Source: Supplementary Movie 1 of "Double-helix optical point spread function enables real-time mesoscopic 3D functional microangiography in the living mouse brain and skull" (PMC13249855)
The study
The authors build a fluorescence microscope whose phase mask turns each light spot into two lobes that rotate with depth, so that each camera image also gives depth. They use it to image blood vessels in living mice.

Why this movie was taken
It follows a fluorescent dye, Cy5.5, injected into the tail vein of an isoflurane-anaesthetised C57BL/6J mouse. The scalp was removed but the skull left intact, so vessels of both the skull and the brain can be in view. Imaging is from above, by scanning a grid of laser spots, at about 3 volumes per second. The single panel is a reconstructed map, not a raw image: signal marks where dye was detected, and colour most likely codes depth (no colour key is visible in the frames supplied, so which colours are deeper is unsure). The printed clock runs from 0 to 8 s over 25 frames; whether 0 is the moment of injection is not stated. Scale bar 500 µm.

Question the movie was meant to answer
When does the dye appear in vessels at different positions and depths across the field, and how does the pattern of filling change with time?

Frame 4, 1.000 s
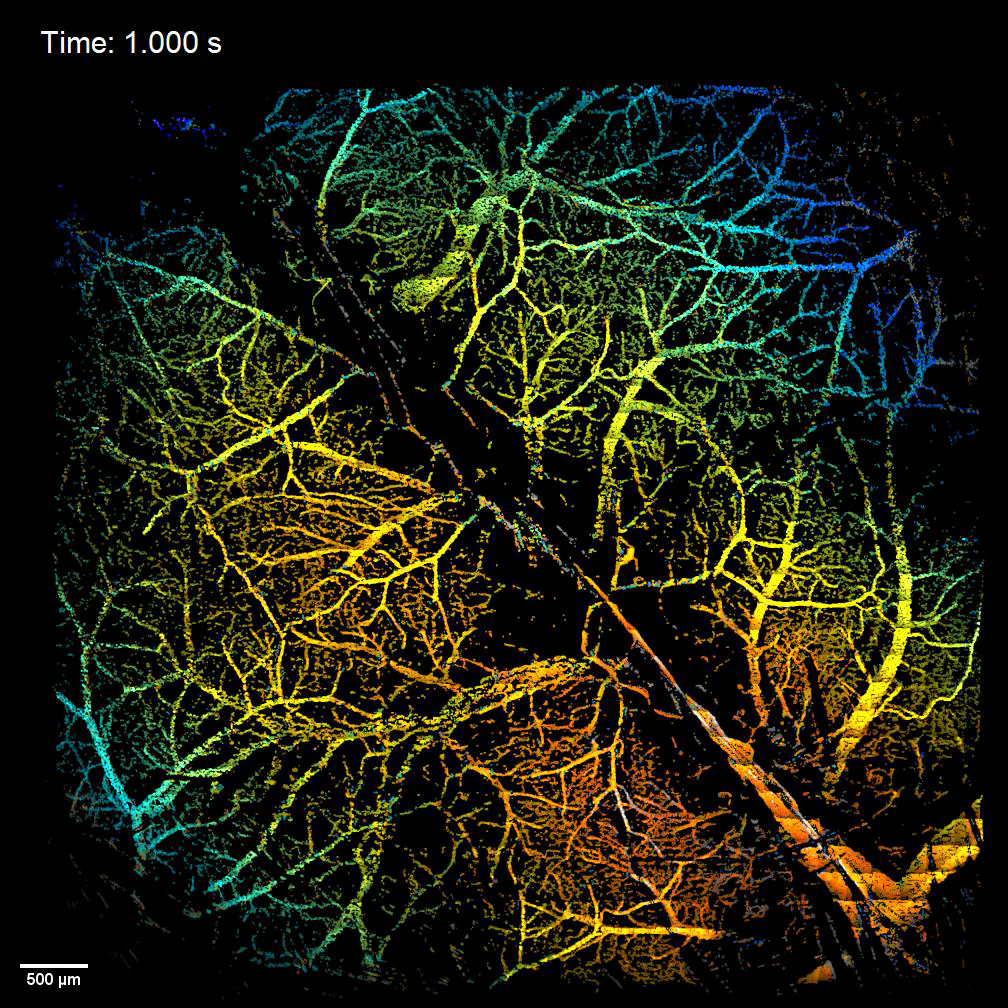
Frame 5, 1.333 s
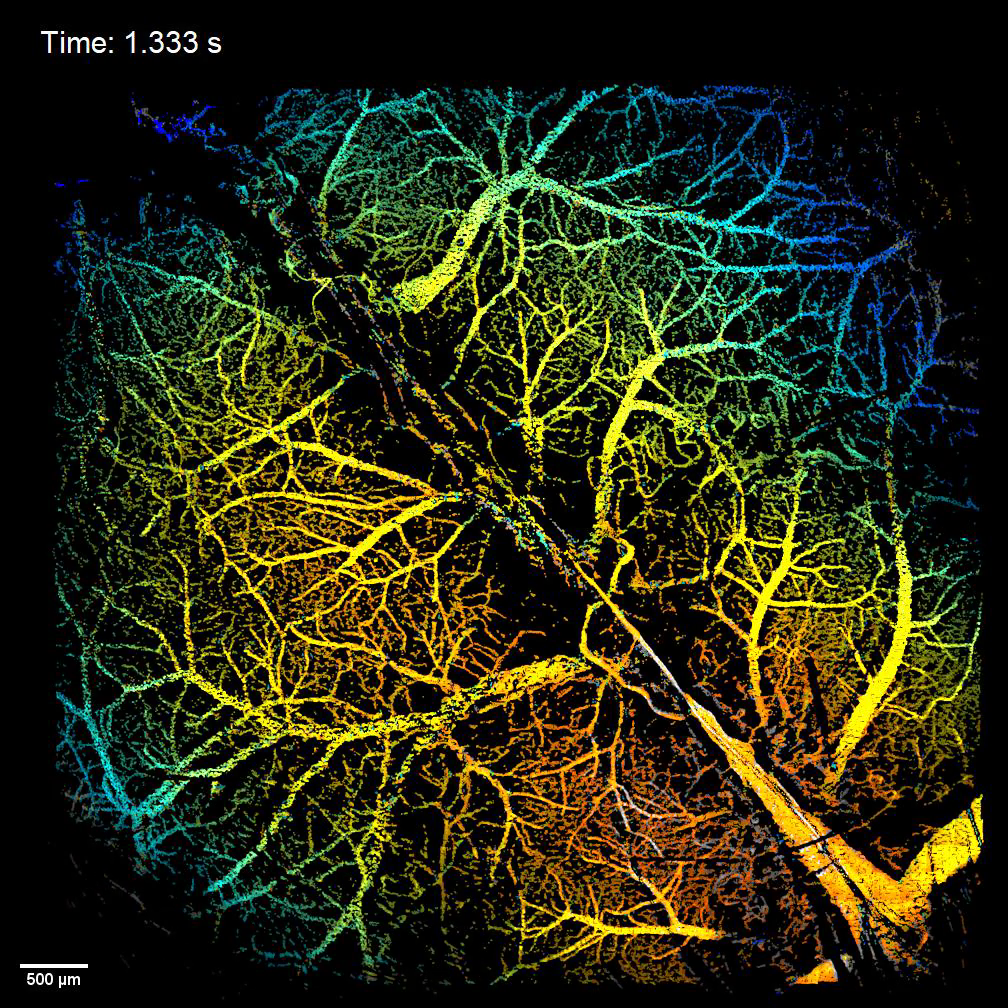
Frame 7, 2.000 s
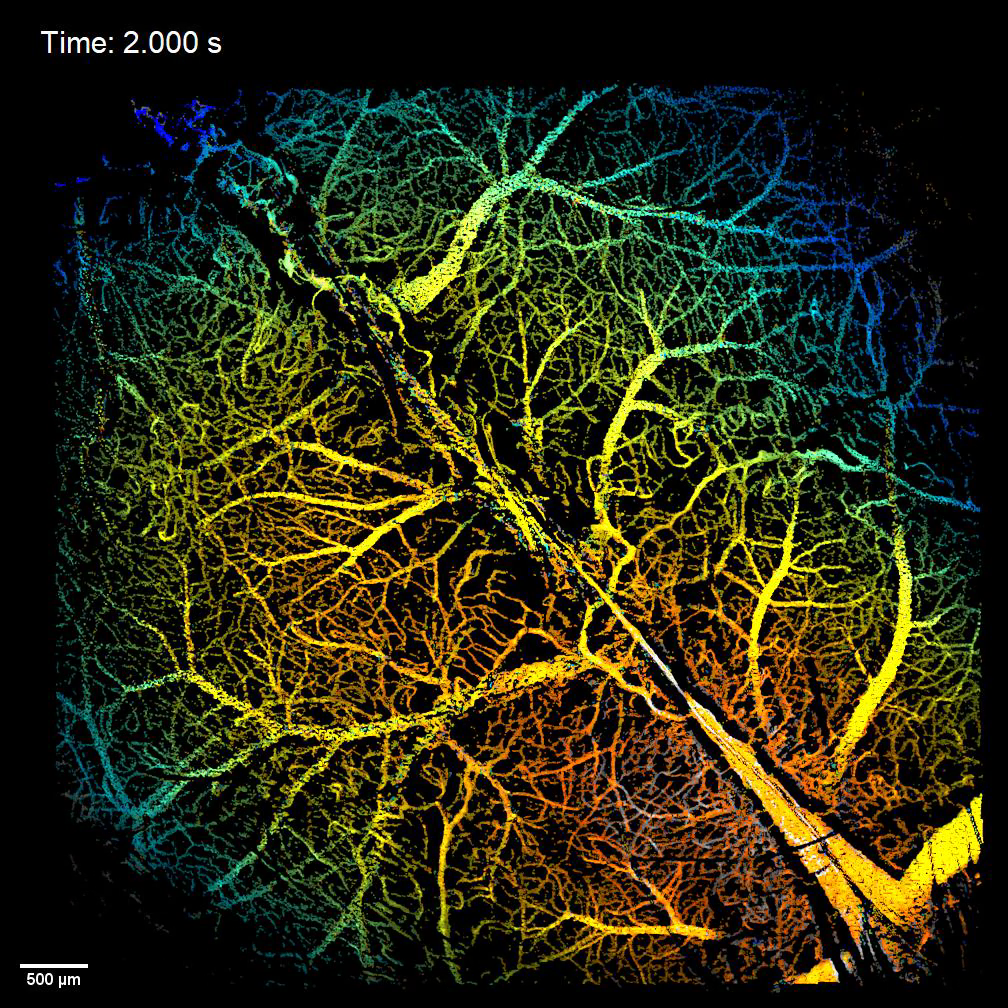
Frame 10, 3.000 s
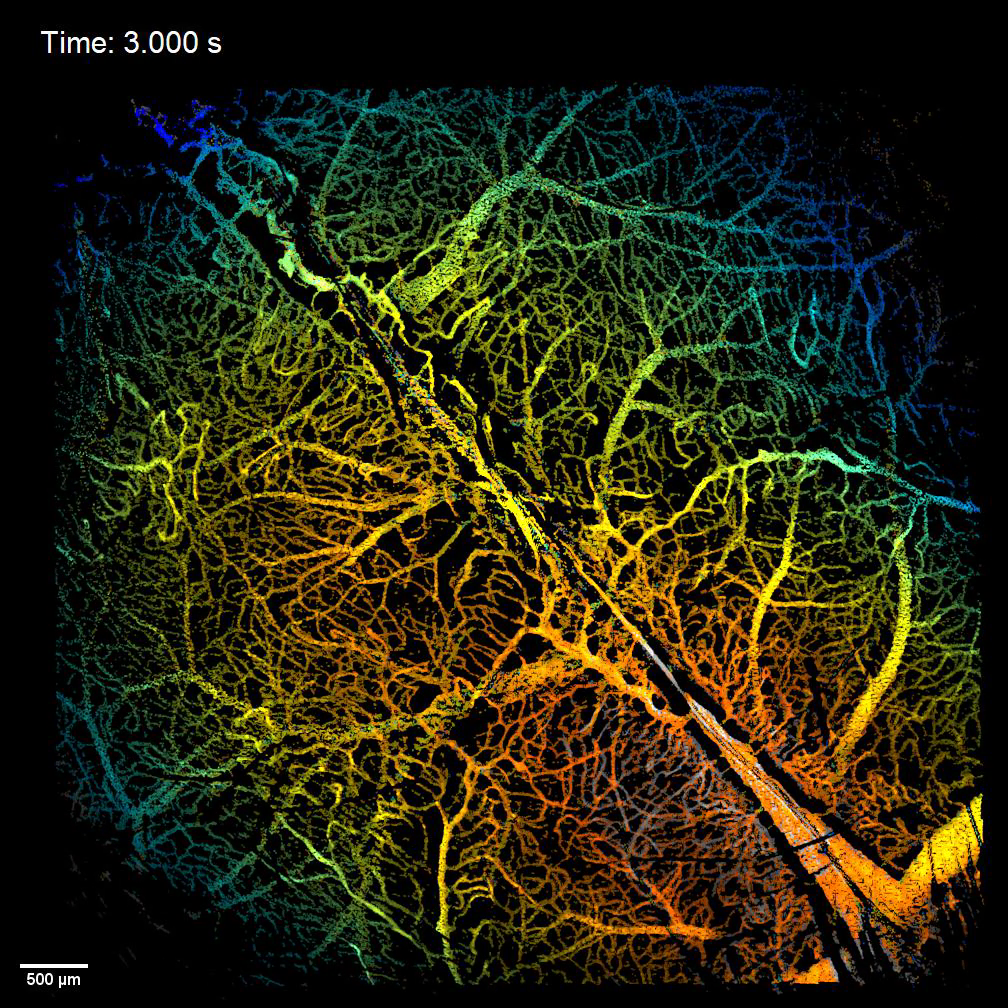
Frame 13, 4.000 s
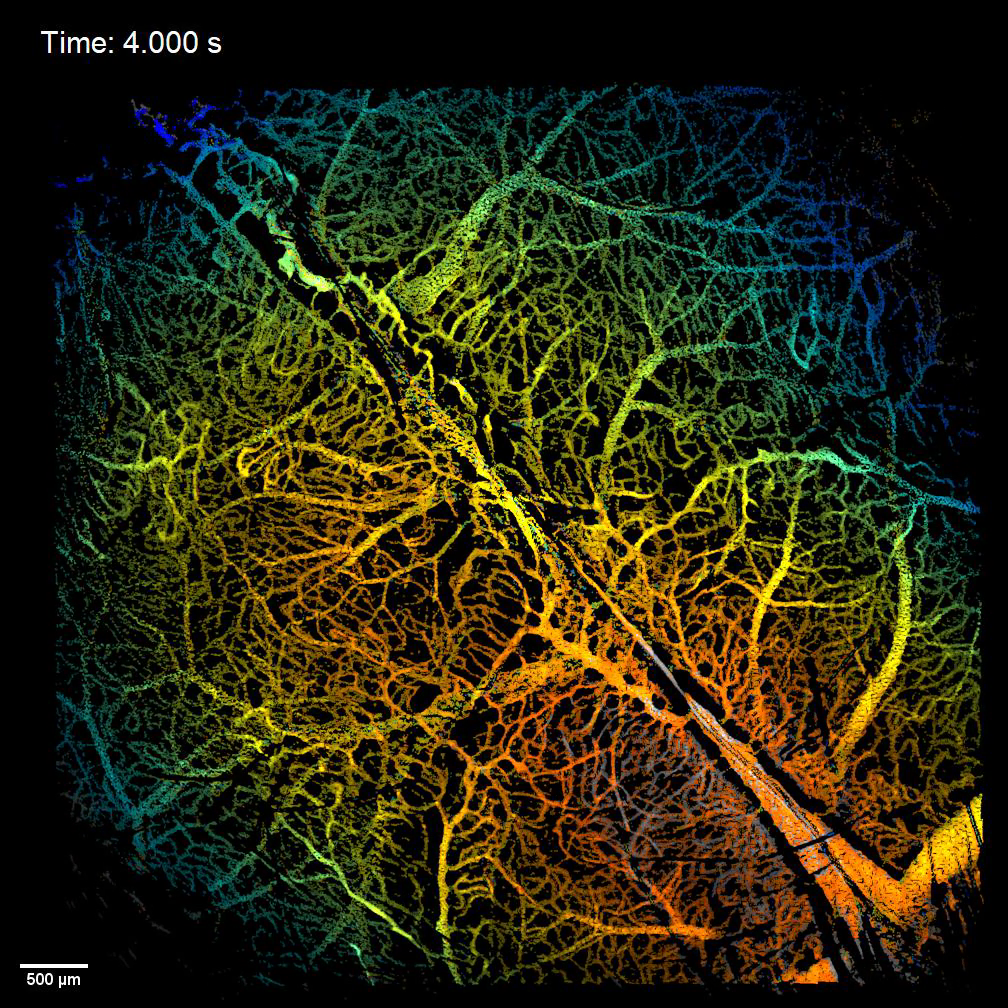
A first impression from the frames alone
The zone with least early cortical signal is the zone where the slow bed later appears. Seen: at 1.0-1.333 s fine signal covers much of the cortex but leaves dark areas beside mid-sinus. From about 1.667 to 3 s those areas fill with looping vessels and trunks that stay strong to 8 s. Inference: the early gap and the late bed may share one cause. Marrow-rich bone or a dural plexus could scatter or outcompete light from the capillaries beneath, so that only the overlying slow bed is reconstructed. The early-dark map would then act as a negative image of the marrow or dural territory, giving a layer cue independent of depth colour. Alternatively, parasagittal cortex itself may be perfused late.

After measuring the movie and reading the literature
Early dark midline strip fills late
In one mouse, the strip beside the brain's midline lacks most of the fine vessel signal seen elsewhere at one second and fills one to two seconds later; blood-rich bone may hide the brain vessels there, but this movie cannot show that.

The tests that would settle the cause (bone and marrow microCT, a midline window in the same mouse, raw lobe images, a second mouse) cannot be run here, and the one available test of a general layer cue came out against it. Off the midline, with slow-vessel pixels excluded, early signal is unrelated to slow-vessel density (rho -0.008); only 2 of 5 slow patches have less early signal than their surroundings.

What is seen is a real local coincidence. Fine vessels cover most of the cortex by 1 s, but a strip along the midline stays nearly empty: its lit fraction is 0.21 of control at 0.667 and 1.0 s, 0.35 at 1.333 s and 0.96 by 3 s. It keeps brightening to 8 s while control peaks at 1.333 s and declines. Five of six early-dark patches near the midline are mostly late-filling, against none of four far from it. Two of six map comparisons beat all 112 shifted copies; one of these is partly arithmetic and the other gives rho -0.42. The remaining four fail, and early-dark pixels are under-represented among the brightest late pixels (14% against 20%), because edge patches stay dim.

Why they coincide is inferred. Competition from the slow bed cannot make the early gap, since that bed is largely unlit then. Late cortical perfusion is weak: the few fast pixels lag 0.28 s, under one frame, and pixels lit at 0.667 s peak on time. Loss of light under blood-rich marrow fits the fading of two of three veins, the marrow beside the sagittal suture and its high attenuation. Against it, the third vein stays bright, one vein regains signal, and remaining near-midline pixels are not dimmer where slow vessels are denser. Missing cortex over the sinus and failed reconstruction remain open, so I put optical masking at about one half.

The source paper plots the late midline bed and reports that calvarial vessels fill after brain vessels. In the passages read it does not describe the early gap. None of three other movies can test it. What is left as new is a measured coincidence in one mouse. Its main use is a caution: missing early signal near the midline of an intact skull should not by itself be read as missing perfusion.

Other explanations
1. DYNAMIC COMPETITION from the slow bed: not the cause of the early gap, which is deepest at 0.667-1.0 s when the zone's brightness is 6 and 14. Early-lit pixels later lost: 12% in dark areas, 5.7% in late areas, 6.8% elsewhere, so some later overwriting is possible. Probability 0.03.
2. PARASAGITTAL CORTEX PERFUSED LATE: for it, fast zone pixels reach half-rise at 1.11 s vs 0.83 s, and late mesh holes equal control (median 53 µm), so the late bed is not told from cortex by geometry. Against it, pixels lit at 0.667 s peak on time and the zone does not peak and wash out. Probability 0.12.
3. TRUE LACK OF CORTEX over sinus and fissure: can explain the innermost 0.2-0.3 mm; early brightness is still 35.5 on one side at 0.3-0.6 mm but 60.6 on the other, so the gap is uneven. Bright remaining pixels also fit sparsity. Probability 0.18.
4. RECONSTRUCTION LIMIT (lobe pairing failing in diffuse light; wrong-depth specks): not separable from attenuation without raw data. Probability 0.15.
5. CHANCE or scan stripes: 0.02.

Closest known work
Nearest opened: PMC13249855 (source): reports the skull delay and plots the late midline bed; it does not describe the early gap.
Nearest for mechanism, opened in passages: PMC8770570: calvarial marrow attenuates light more than bone, attributed to blood; no cortical shadow mapped.
Opened in passages: PMC12447874 (marrow and channels beside the sagittal suture; no dynamics); PMC9189679 (skull scattering blurs cortical vessels; marrow studies usually use sutures); PMC11845787 (calvarial vessel and nerve maps).
Search summaries only: PMC5343427, PMC7156750.
Left as new: the measured coincidence, near the midline of one mouse, of early missing signal with the late bed.

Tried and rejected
Early density vs late rise as sole proof (arithmetically coupled). Four other map pairings (no better than shifted copies). Hue change at jointly lit pixels as sign of deep-to-shallow replacement (-1.8 degrees in zone, -2.8 in control). Fast vs slow density off midline (-0.50, but the classes exclude each other and shifts reach -0.45), gone once slow pixels are excluded. Mesh geometry (holes 53 µm in both at 3 s; widths 62 vs 53 µm).

